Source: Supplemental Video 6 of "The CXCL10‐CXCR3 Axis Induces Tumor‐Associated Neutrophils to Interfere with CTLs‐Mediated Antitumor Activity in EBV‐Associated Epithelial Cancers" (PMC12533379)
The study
The authors ask how neutrophils behave around EBV-positive and EBV-negative nasopharyngeal and gastric cancer cells, and whether this matters for killing by T cells. One behaviour studied is the release of neutrophil extracellular traps (NETs), web-like extracellular DNA with granule proteins.

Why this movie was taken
It is one of eight time-lapse videos of neutrophils freshly isolated from healthy donors' blood, held in a Matrigel/collagen (PureCol) gel with tumor-cell supernatant. The series covers supernatants of EBV-negative (HK1, AGS) and EBV-positive (HK1-EBV, AGS-EBV) lines, with or without DNase I, which digests DNA. The caption does not say which condition Video 6 is, and no label is printed. Green is SYTOX Green, a dye for DNA that is extracellular or in cells with broken membranes; grey appears to be transmitted light. Single panel. Z-stacks were taken every 10 min for 4 h (25 frames here). No scale bar.

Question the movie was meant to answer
Do neutrophils in this supernatant release DNA over 4 h, and what does the green signal look like over time?

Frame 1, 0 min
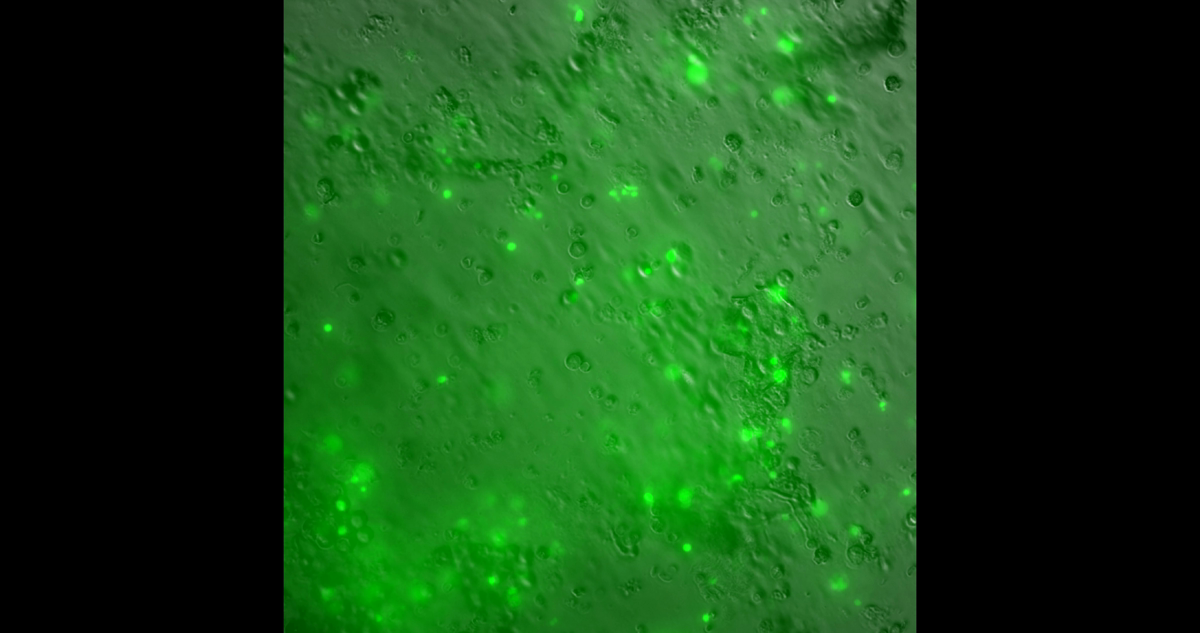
Human neutrophils, short-lived blood cells with lobed nuclei and granules full of proteases and myeloperoxidase, sit in a collagen/Matrigel gel bathed in whatever soluble factors and vesicles a tumor line has secreted. In other work, a strongly stimulated neutrophil can decondense its chromatin, through reactive oxygen species, elastase or PAD4-driven histone citrullination, and then expel it as a NET, commonly over one to four hours. SYTOX Green cannot cross an intact membrane, so it reports DNA only once the cell leaks or its chromatin is outside. If DNase I is present, it could digest released DNA while the cells still respond.

At the start most neutrophils still exclude SYTOX: many rounded or irregular cells, single and clumped, are visible only by transmitted light. A minority have already exposed DNA, mostly as compact, nucleus-sized spots, which fits cells with broken membranes whose chromatin has not spread. These probably include cells damaged during isolation or embedding, though early NET-forming cells would look similar. Softer, larger spots may be swollen chromatin or simply nuclei at other depths, and the broad haze may be out-of-focus DNA or unbound dye. I see no definite DNA web, so this is the baseline for later release.

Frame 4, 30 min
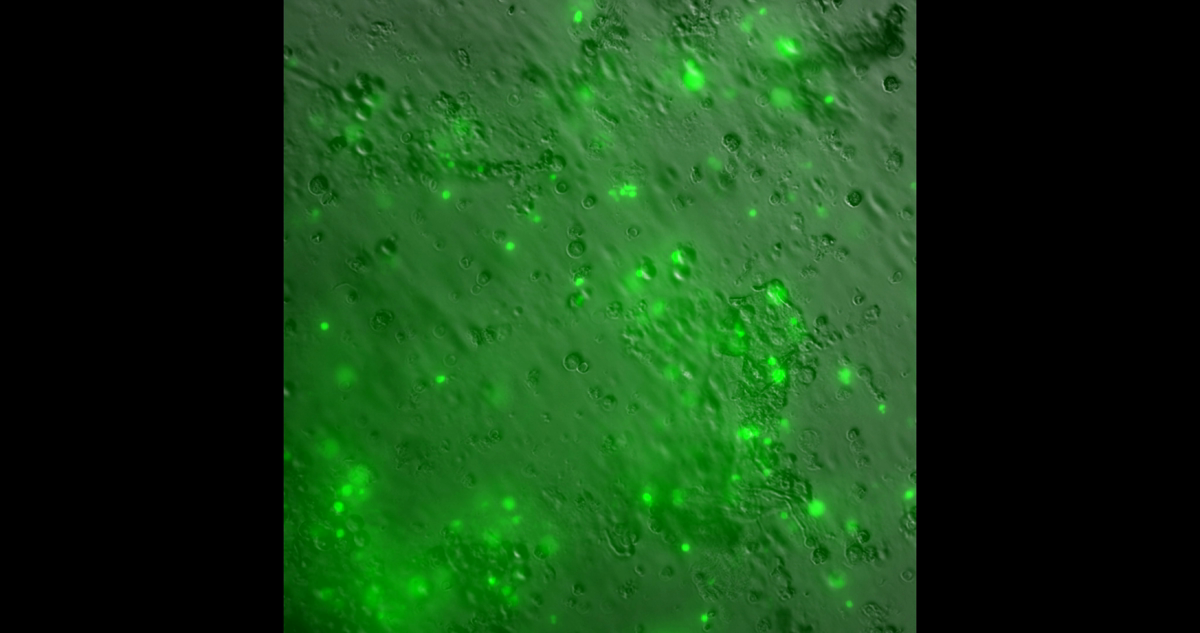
Over the first half hour the neutrophils show little clear new DNA release: most still exclude SYTOX, and the cells that were already permeable mostly keep compact signals in the same places. Such stability fits chromatin held inside dead or leaky cells rather than actively spreading NETs.

A few sites do change. Soft spots appear or strengthen near the clumps and in the lower-left group, and one cell beside the strand-like material gains about half again in signal without widening, while a bright signal at the edge of the dark clump loses about a third by 20 min. A gain without spreading fits a worsening leak better than loosening chromatin, and the fading could mean DNA dispersal or digestion. However, cell texture sharpens across the gel, so settling or a focus shift could contribute to both.

The diffuse SYTOX haze weakens across the whole gel, by about 15%, while compact signals mostly hold, so bleaching alone is a poor explanation. Dye may be leaving the gel, or dispersed DNA may be diffusing away or being digested; by itself the fading does not show DNase activity. This short interval is compatible with the lag before NET release known from other work.

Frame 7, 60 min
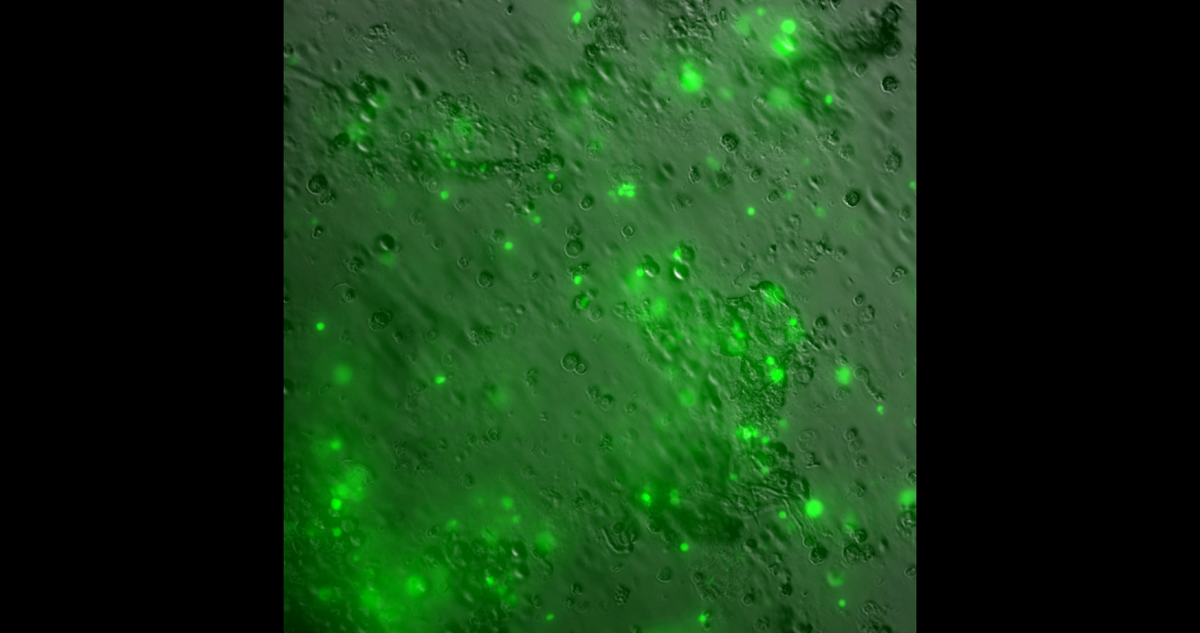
A few neutrophils now lose their membrane barrier or loosen their chromatin, while most still exclude SYTOX. The clearest abrupt event is in the upper clump: a round, smooth SYTOX-bright body appears beside an already permeable cell between 30 and 40 min and is still bright at 60 min, as expected when a membrane ruptures and dye floods onto DNA that still holds a nucleus-like shape. In the lower-left group a second, compact body emerges beside a soft signal at 50 to 60 min.

A permeable cell at the far edge of the gel changes more slowly and more tellingly. Its compact spot nearly doubles in width from 30 to 60 min, to almost a whole cell's width, while its total signal rises by about 60%. Defocus alone would not add signal, so its chromatin is probably swelling through the dead cell as histones lose their grip on DNA. In classic NET formation, chromatin fills the cell before the membrane ruptures (PMC6138659); here the membrane already leaked, so this may be a late NET intermediate or swelling after ordinary death. The cell beside the strand-like material becomes an even disc but gains mainly brightness and little width, which fits more dye entry.

No filaments or webs extend from these cells, so ordinary lytic death remains possible.

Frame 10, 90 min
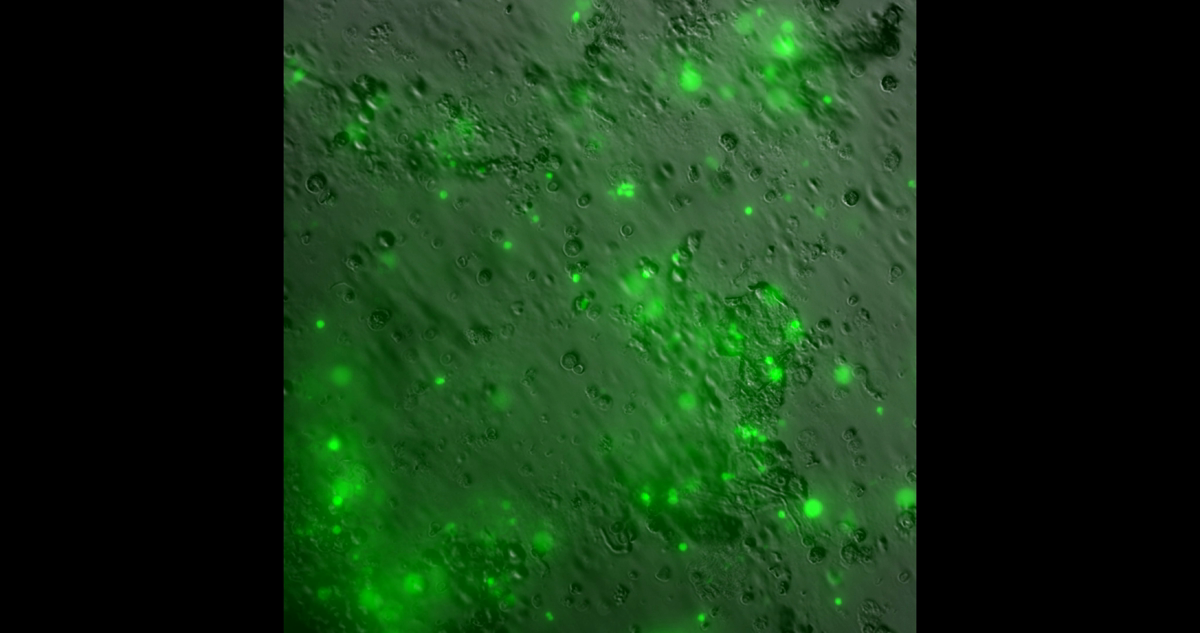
Neutrophils continue to lose membrane integrity one by one, while most still exclude SYTOX. Among the cells crowded at the lower left, the compact body that emerged by 60 min gains most of its remaining signal by 70 min and then levels off, spreading little. Such a quick rise to a plateau fits a leak that opens and lets dye saturate DNA still packed in a nucleus. A cell at the far upper-left edge goes from no signal to bright in the last 10 min, more like a sudden rupture, and new soft signals appear in the upper clump and beside the dark clump.

At the far edge of the gel, the permeable cell seen swelling by 60 min widens further, to about the width of a whole neutrophil by 90 min, and its total signal rises again, so its chromatin probably keeps loosening.

DNA signal can also be lost. The smooth round body in the upper clump, bright through 70 min, is smaller and dimmer by 80 min and weaker again at 90. Its chromatin may have dispersed or been digested, or it may have shifted in depth; nearby bright cells argue against general bleaching.

At the upper edge of the central clump, a SYTOX-negative cell stretches into a pointed shape, probably a living neutrophil crawling. No DNA webs are visible yet.

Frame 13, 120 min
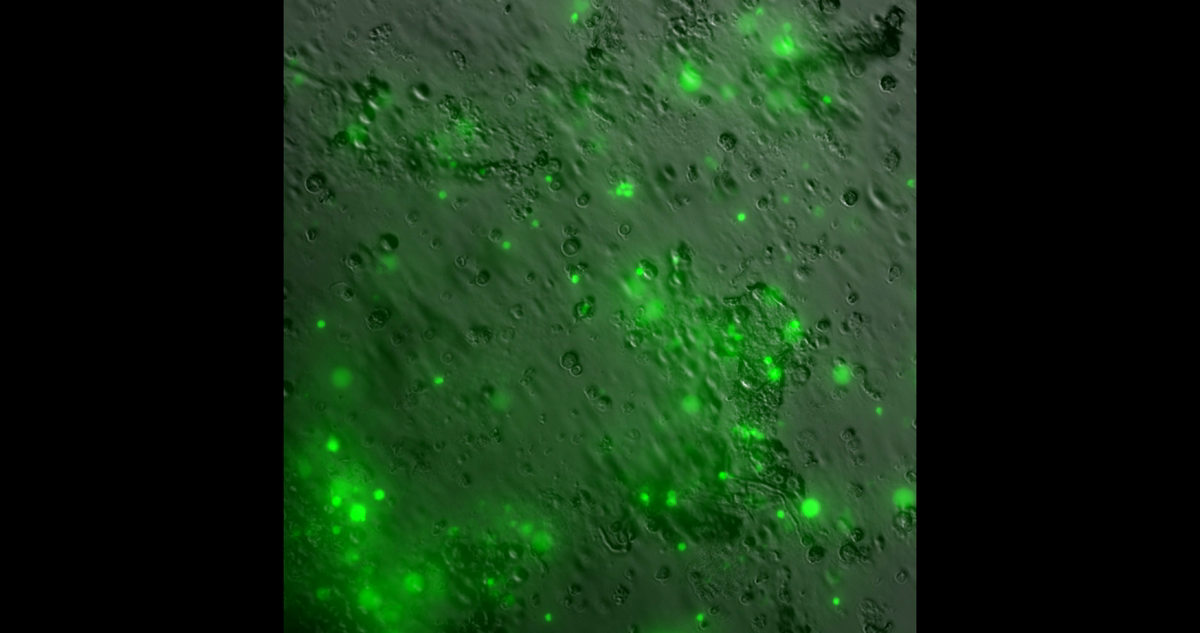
Neutrophils at the lower left are losing their membrane barrier in a local burst, while most cells elsewhere still exclude SYTOX. One cell passes from dark to intensely bright between 100 and 110 min and stays bright at 120 min, as expected when the membrane ruptures and dye floods onto concentrated DNA. Its broad, slightly uneven outline could be swollen chromatin, a lobed nucleus or two overlapping cells. A neighbour gains signal in steps, faint at 100 min and bright by 110, more like a worsening leak. Their closeness hints at a shared local stimulus or damage from dying neighbours, but two cells cannot establish that.

The far upper-left cell fades steadily after 90 min, so its gain was transient and rupture is less certain; DNA loss or a depth change remains possible. The pointed cell near the centre retracts or moves back toward its clump, supporting a living, motile neutrophil. The new DNA signals stay compact, without webs, so they do not yet separate NET formation from ordinary lysis.

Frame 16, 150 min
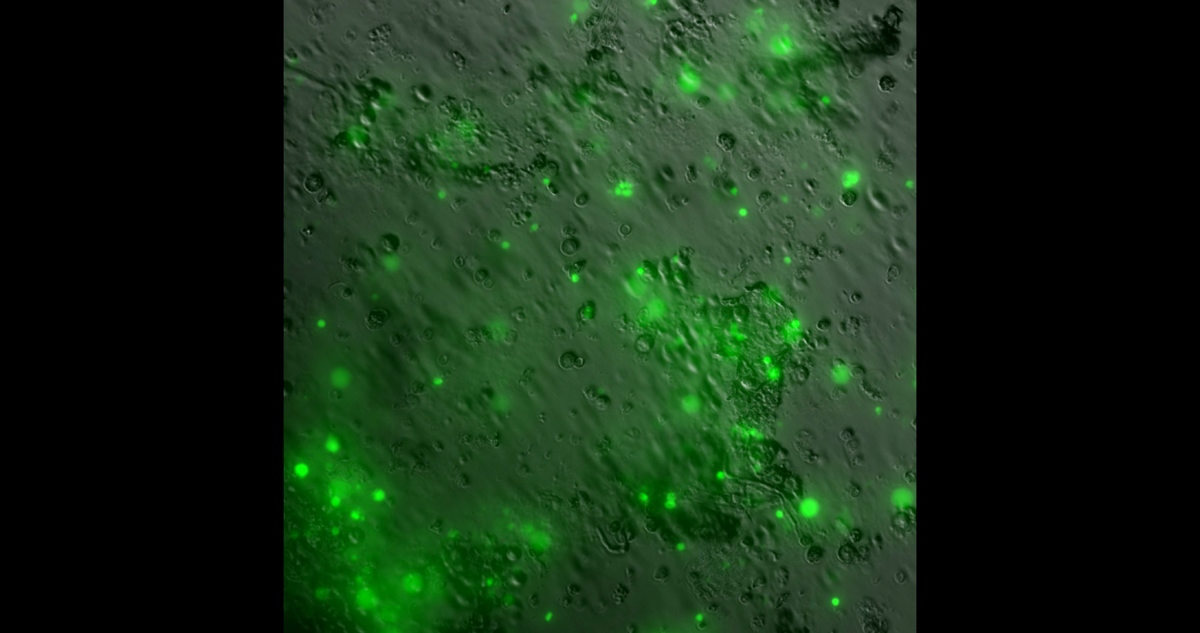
Neutrophils keep exposing their DNA one at a time, at speeds that suggest different ways of dying. At the far-left edge of the lower-left group, a faint, soft cell brightens by 130 min and is an intense, compact disc by 140, as expected when a leaking membrane fails and dye fills the nucleus. Across the gel, a cell beside a still SYTOX-negative neighbour lights up between 130 and 140 min and is brighter at 150. Its lobed outline could be a nucleus that has not decondensed, which would favour ordinary lysis over NET formation, or two touching bodies.

Elsewhere in the open gel, two small spots, barely detectable at 120 min, brighten step by step to 150 min without widening beyond a fraction of a cell. Slow dye entry onto small, condensed DNA is probably late apoptosis, in which a shrunken nucleus remains while the membrane gradually fails.

The intense cell from the 110 min burst shrinks from 130 min to a small core with fragments, losing about half of its signal by 150. Adjacent cells stay bright, arguing against bleaching or a general focus shift. Its loosened chromatin may have dispersed or been digested, while compact nuclei, probably better shielded by histones, persist; local movement remains possible. No webs are visible, and loss alone cannot identify DNase treatment.

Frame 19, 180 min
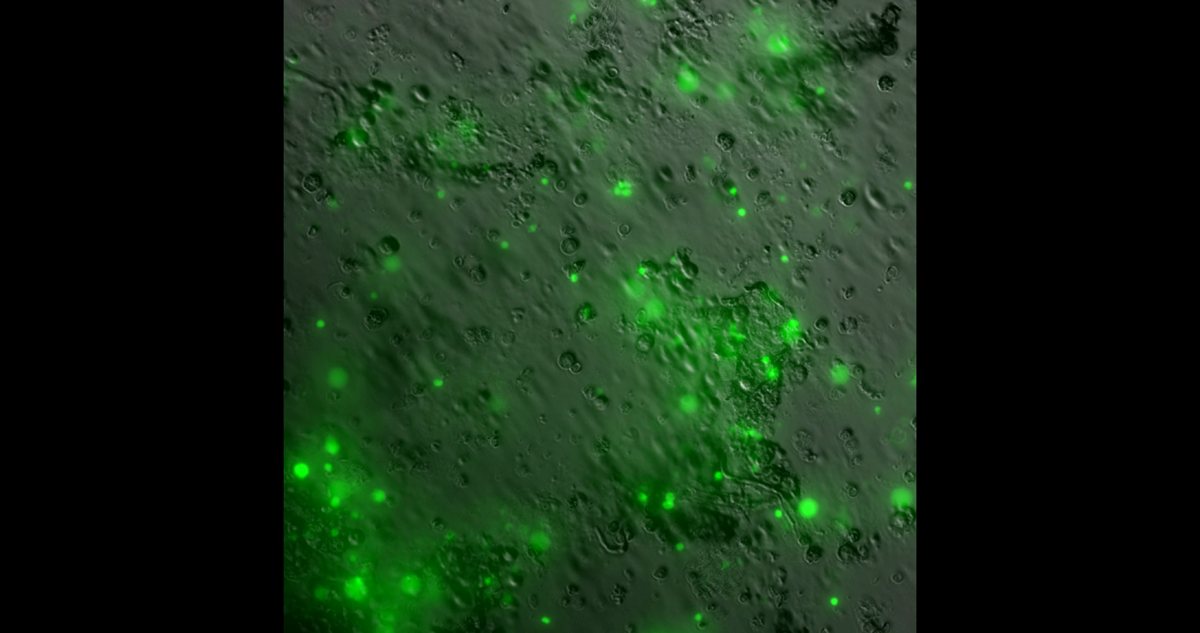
Some neutrophils now lose exposed DNA within tens of minutes, while others keep it or expose more. The lobed cell that lit up beside a SYTOX-negative neighbour dims by 160 min, leaves only a faint halo by 170 and is essentially gone by 180. The neighbour stays in view and nearby nuclei remain bright, so bleaching or a general focus shift is unlikely. Such rapid loss weakens my earlier case for an undecondensed nucleus after ordinary lysis; accessible chromatin probably dispersed or was digested. Drift of that cell alone remains possible.

The burst cell's remnant also keeps fading, as does a soft signal in the open gel. The neighbour that lit up in the same burst now begins a slow decline, by about a fifth since 150 min, whereas the intense far-left disc persists.

Meanwhile, a compact signal beside that disc emerges faintly by 160 min and strengthens through 180, and the two small spots in the open gel keep brightening without spreading, all fitting slowly growing membrane leaks onto condensed nuclei. Repeated gain and loss without webs would suit DNase I, but natural nucleases or dilution of released DNA could do the same.

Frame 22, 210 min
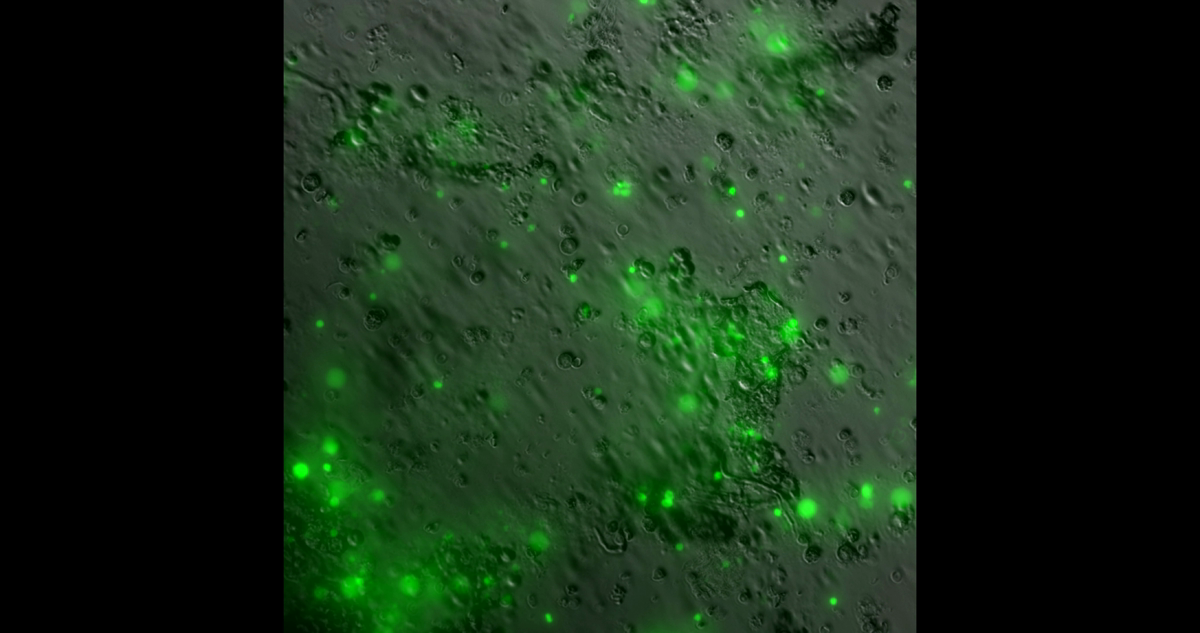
One more neutrophil loses its barrier late and abruptly, while most others hold their state. Between two discs that were already permeable, in the gel beyond the strand-like material, a cell with no signal at 200 min is strongly SYTOX-positive at 210. Such a jump within one 10 min interval fits membrane rupture better than a slow leak. Its DNA has a bright part and a softer part, which could be nuclear lobes, chromatin starting to loosen, or two bodies at different depths; a cell entering the imaged depth is less likely but possible.

In the lower-left group, the compact signal beside the far-left disc goes on brightening and both persist, while the surviving neighbour from the 110 min burst keeps fading and is now well below its peak. DNA loss is therefore selective even among adjacent cells.

At the upper edge of the central clump, a small permeable body attached to a SYTOX-negative cell shifts by about a quarter of a cell width between 200 and 210 min, beyond the slight gel drift. It has rocked by similar amounts since about 140 min, so it is probably being nudged by living neutrophils around it; one such shift does not show that it is carried away. No webs appear.

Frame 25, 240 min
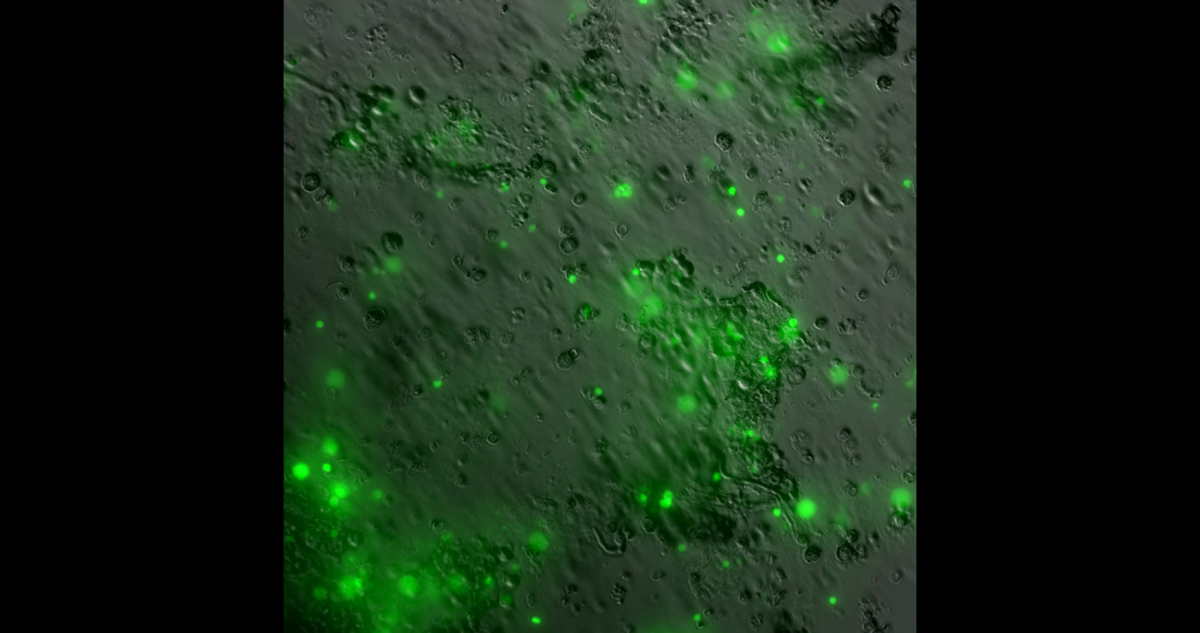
A neutrophil in the lower-left group exposes its DNA in the most NET-like event so far, and much of that DNA signal is then quickly lost. Where only a broad, soft signal lay at 210 min, an intense, irregular cloud wider than neighbouring nuclei appears by 220, shrinks to a rounder body by 230 and dims further by 240, when about two thirds of the added signal has gone and a bright core remains. This fits rupture releasing loosened chromatin, whose outer part disperses or is digested. Glare from very bright DNA may exaggerate its width, and no strands are resolved.

The late-rupturing cell between the two discs is still bright at 220 min, halves by 230 and keeps about a quarter of its signal at 240, while both discs persist, again arguing against bleaching. The small compact spots in the open gel also persist, and another that has grown slowly is now clear.

Over 4 h, then, a few neutrophils release or expose DNA asynchronously, some abruptly and often briefly, others by slow, lasting leaks, without lasting webs, while most exclude SYTOX. DNase I would fit this pattern, but natural nucleases or dilution could too, so the condition stays unproven.

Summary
Human neutrophils, held in gel with tumor-cell supernatant, keep SYTOX Green out until their membranes fail. The dye then reports DNA inside leaky cells or released from them. At 0 min most cells excluded it, and a minority were already permeable. Little new release was clear by 30 min. From 30–60 min single cells began to rupture, and a permeable cell at the far edge of the gel spread from a compact spot to a disc as wide as a whole cell by 90 min, with its total signal roughly tripling since 0 min; it persisted to 240 min and is the best case of swollen chromatin. The cell beside the strand-like material was broad from the start and mainly brightened. A local burst followed in the lower-left group at 100–110 min, then abrupt events at 130–140, 200–210 and 210–220 min. Several of these signals shrank or faded within 20–40 min while neighbours stayed bright, so their DNA probably dispersed or was digested, although movement in depth remains possible. Other signals lasted: the far-left disc from 140 min, and small compact spots that brightened slowly over an hour or more without spreading. The spots best fit condensed, apoptotic nuclei whose membranes leak. Most cells still excluded dye at 240 min.

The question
Partly answered. Some neutrophils newly expose DNA, one by one rather than as a population, as shown at 110, 140, 210 and 220 min. The signal is mostly compact spots or smooth discs, some lasting and some brief. The irregular cloud at 220 min, which lost about two thirds of its added signal by 240, is the best candidate for NET-like release, but no filaments or lasting webs are resolved in any frame. SYTOX alone cannot separate NETs from lysis, and in other work cultured neutrophils began to die spontaneously after about three hours (PMC5423591). Absent webs say little about treatment: sibling Videos 5 and 7 gain far more SYTOX-bright area (about five- and threefold) yet also show mainly spots and discs. Brief signals are not distinctive either. The one suggestive difference is the diffuse haze, which falls by about two thirds here and strongly in Videos 2, 4 and 8, but little in Video 7, and was almost absent from the start in Video 5. Digestion of dispersed DNA could do this, but so could dye loss or bleaching, and those videos' conditions are also unknown here. Without a label or matched control, neither the supernatant nor the treatment can be identified.

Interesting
1. Exposed DNA follows at least three courses: abrupt and brief, abrupt and lasting, and slow and lasting. Loosened chromatin may be more open to nucleases than compact or enclosed chromatin, and slow spots may be apoptotic. Moderate confidence in the pattern, low in the cause. Test by tracking cells in 3D with annexin V, citrullinated histone H3 and elastase staining, with and without DNase I or a nuclease inhibitor.

2. Several abrupt exposures occurred in the crowded lower-left group. Dying cells may trigger neighbours, or crowded or damaged cells may simply share a fate. Low confidence: few events, and more cells there. Test with spatial statistics corrected for density, and by laser-killing one cell while watching its neighbours.

3. The far-edge cell's chromatin expanded to whole-cell width after its membrane already leaked. In classic NET formation chromatin fills the cell first and the membrane then ruptures (PMC6138659), though another account has permeability rising gradually before the final rupture (PMC10285529). It may be a stalled NET-forming cell or post-mortem swelling. Moderate confidence in the expansion, low in the cause. Test with a cell-permeable DNA dye and a membrane dye, blocking PAD4 or elastase.

